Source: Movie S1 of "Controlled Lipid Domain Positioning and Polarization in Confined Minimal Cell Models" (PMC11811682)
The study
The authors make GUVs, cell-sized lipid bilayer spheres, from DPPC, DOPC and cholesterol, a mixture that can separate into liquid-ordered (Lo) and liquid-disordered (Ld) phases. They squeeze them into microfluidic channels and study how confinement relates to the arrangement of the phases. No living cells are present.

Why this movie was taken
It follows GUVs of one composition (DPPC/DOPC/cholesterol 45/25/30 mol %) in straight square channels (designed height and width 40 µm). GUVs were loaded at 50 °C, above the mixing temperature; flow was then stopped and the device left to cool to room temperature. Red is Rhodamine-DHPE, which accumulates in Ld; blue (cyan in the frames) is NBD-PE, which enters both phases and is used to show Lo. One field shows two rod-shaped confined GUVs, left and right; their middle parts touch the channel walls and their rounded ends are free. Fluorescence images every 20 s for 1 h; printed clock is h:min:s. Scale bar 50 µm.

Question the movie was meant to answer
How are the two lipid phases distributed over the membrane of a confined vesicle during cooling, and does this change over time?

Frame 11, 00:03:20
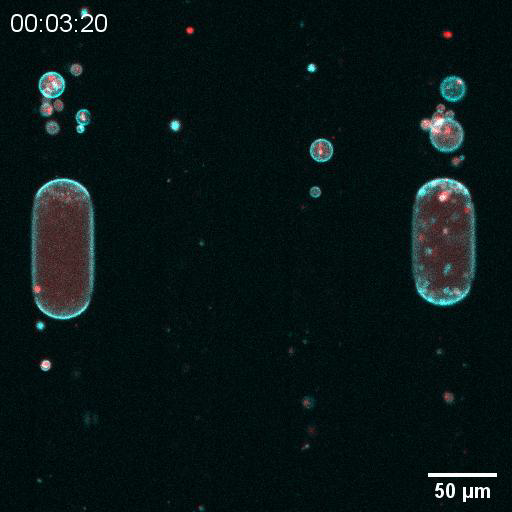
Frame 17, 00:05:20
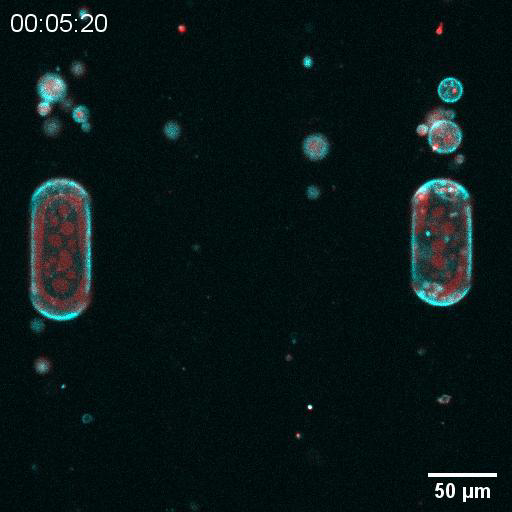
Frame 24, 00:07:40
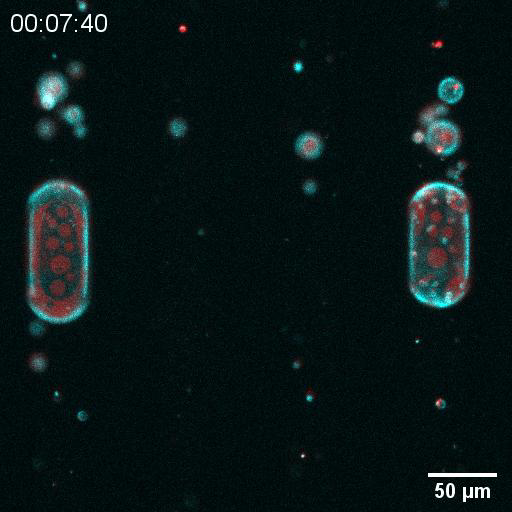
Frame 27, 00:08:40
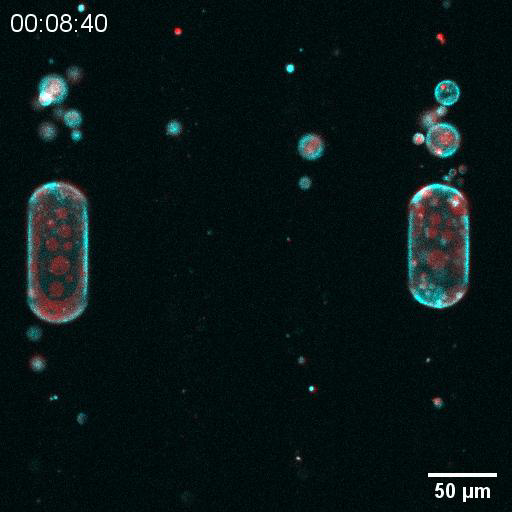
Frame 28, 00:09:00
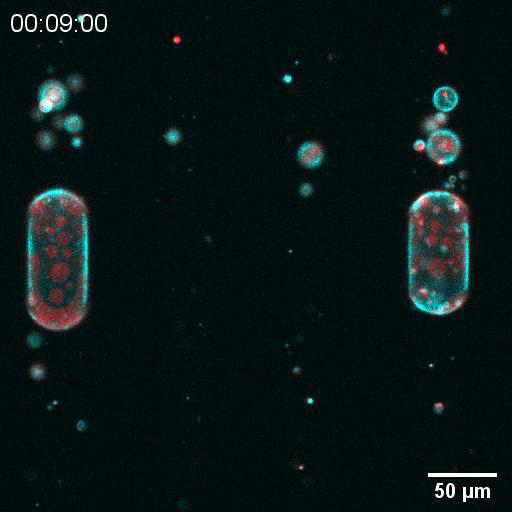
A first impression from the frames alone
A continuous Ld band frames the wall pattern at the start of demixing, with Lo caps outside it, then opens and drains. Frames: fine mottling appears at about 04:00. By 04:20-05:20 an Ld band runs along the rim of the flat area, enclosing round Ld domains in Lo, while the caps are mainly NBD-rich. The band is open at 08:20-08:40. Known: line tension should quickly break or round a long, narrow ribbon. Inference: for about four minutes something at the contact rim (intermediate curvature, the edge of the thin water film, or a local cooling difference) may have favoured or nucleated Ld there. The final pattern (Ld caps) would then hide an earlier preference for the rim. The right vesicle shows only partial Ld at its shoulders, so this rests on one clear example.

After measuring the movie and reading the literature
Fluid lipid phase first frames the wall contact
In one squeezed artificial vesicle that was cooled until its lipids separated, the fluid lipid phase first formed a band around the wall-touching area, and about four minutes later the band broke and drained into the two rounded ends.

First, the limits. A closed band occurs in 1 of 2 Lo-rich confined vesicles and in neither Ld-rich setting (one channel vesicle, one pillar field). No movie measures curvature, wall gap or temperature, so its cause is untested.

As these vesicles cool, the end state is simple: the minority phase sits in the two free caps (Figures 2-4). The reader noticed that, before this, the fluid phase (Ld) outlines the wall-touching area. In the left vesicle that is real, and Movie S2, a close-up of the same vesicle, shows it plainly.

At 3:40 the membrane is uniform. At 4:00 the flat area is a fine labyrinth and a broken Ld stripe runs along its edge. Measured from the pre-demixing outline, brightness 7.5-9 um inward rises from 86 and 83 to 108 and 114 on the two long sides, with dips beside each peak. It is absent in the five frames before demixing and gone later, so projection does not create it. At 4:20 the loop is closed; edge coverage stays about 0.8-0.9 until 6:20, the top opens near 8:00-8:20, and coverage is about 0.35 by 9:40 while the caps fill.

Two corrections. The caps hold Ld patches from the start, and the bottom cap is mostly Ld by 5:40. And the right vesicle is not blank: one long side has the stripe at first demixing (+18.8 +- 4.6), the other fails the same test (+1.4 +- 4.0), though medians suggest it. It never closes.

My reading: a weak geometric bias at the contact rim places the stripe, fast coarsening of the off-wall corner membrane swells it, and line tension drains it. A rough energy estimate, an inference, says corner curvature could steer small domains but not hold a ribbon. Against a strong liking of Ld for the rim, the Ld-rich vesicle gathers Lo droplets there and shows no onset stripe. Coarsening alone remains a serious rival, since 20 s separate the frames.

The source paper has much of this. Figure 2C shows the band, and the text says Ld domains fused first at the corner regions, then at the tips, with a curvature gradient as possible cause. Its pooled plots bin along the long axis and cannot show a rim band. Curvature pinning of Ld is known on scaffolds, and composition splitting at a contact line in theory. What is left as new is small: the closed loop and its presence at onset, from one clear vesicle and part of a second. Fast confocal stacks of several Lo-rich vesicles would settle it.

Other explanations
1. Faster coarsening in the free membrane, no bias (about 30%). For: whichever phase is the minority grows at the rim (S4 rim median diameter 3.4 um in frame 18, 7.7 in 32; centre 3.4 and 4.9); no onset stripe in S4; closed band in only 1 of 2. Against: the stripe is already in the first demixed frame. Events within the 20 s gap are unseen, so it is not excluded.

2. Wall effect: contact area favours stiffer Lo (undulation repulsion or weak adhesion) and pushes Ld to the rim (about 10%). For: flat-area Ld total falls from 585 to 356 square um, frames 14-181. Against: in the Ld-rich vesicle the contact area ends Ld. Not directly tested.

3. Optical projection of corner membrane (about 3%). Against: no stripe in frames 8-12 and it vanishes later in the same geometry. It does distort width.

4. Local cooling difference (about 2%). Not tested; a gradient lasting 20 s over a few um of water is implausible (established knowledge) and would not explain the swap of phases at the rim.

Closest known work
NEAREST: PMC11811682 (source; opened): same vesicle, same corner-first order, same curvature-gradient idea. Left as new: the closed band and the stripe at the first demixed frame.
PMC7474073 (opened, passages): phase-separated membranes on colloidal scaffolds, domains pinned by curvature and rigidity, POPC-rich LD phase at the curved neck. Same: shape positions Ld. Differs: smaller fixed supported membranes, final states.
PMC3565373 (opened, passages): theory of adhesion splitting a vesicle into bound and unbound segments of different composition. Same: contact line divides phases. Differs: equilibrium; no rim band in the passages read.
PMC7828815 (abstract only): simulated surface-directed spinodal decomposition in polymers; enrichment layer at a wall, droplets in the bulk. Different system.
PMC6432855 (abstract only): gel/fluid placement by cell geometry in bacteria.
The source cites a GUV compressed between walls whose minority phase left the flat parts; that paper was not found or opened, so novelty is judged only within the ten or fewer searches made.

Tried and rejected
MEASUREMENTS AGAINST THE READING: right side of the right vesicle, no stripe by means (+1.4 +- 4.0 in frame 14, -1.9 +- 4.9 in 15); right-vesicle left side fades by frames 16-17; frame-13 contrast on the left vesicle's right side is weak in S1 (+3.6 +- 2.9); frame-13 stripe only 23% continuous; no stripe in S4 at onset and Lo gathers at the rim there; caps not purely Lo; by fixed threshold the best contour in frames 15-26 was never fully covered (longest run 24-68%).

METHOD FAILURES: a check mask was wrong, its zone numbers discarded (flat early profiles kept). A check crashed, replaced by 34. Frame-14 coverage in 34 is circular. The 24-sector count scores the obvious left band only 15-16 of 24, so it cannot judge closure. S4 outlines are poor at the caps; maxima ignored. S4 profiles are disturbed by bright inclusions. The call-40 distance windows were chosen after seeing a check, so the right vesicle is the fairer test; its blocks are not fully independent.

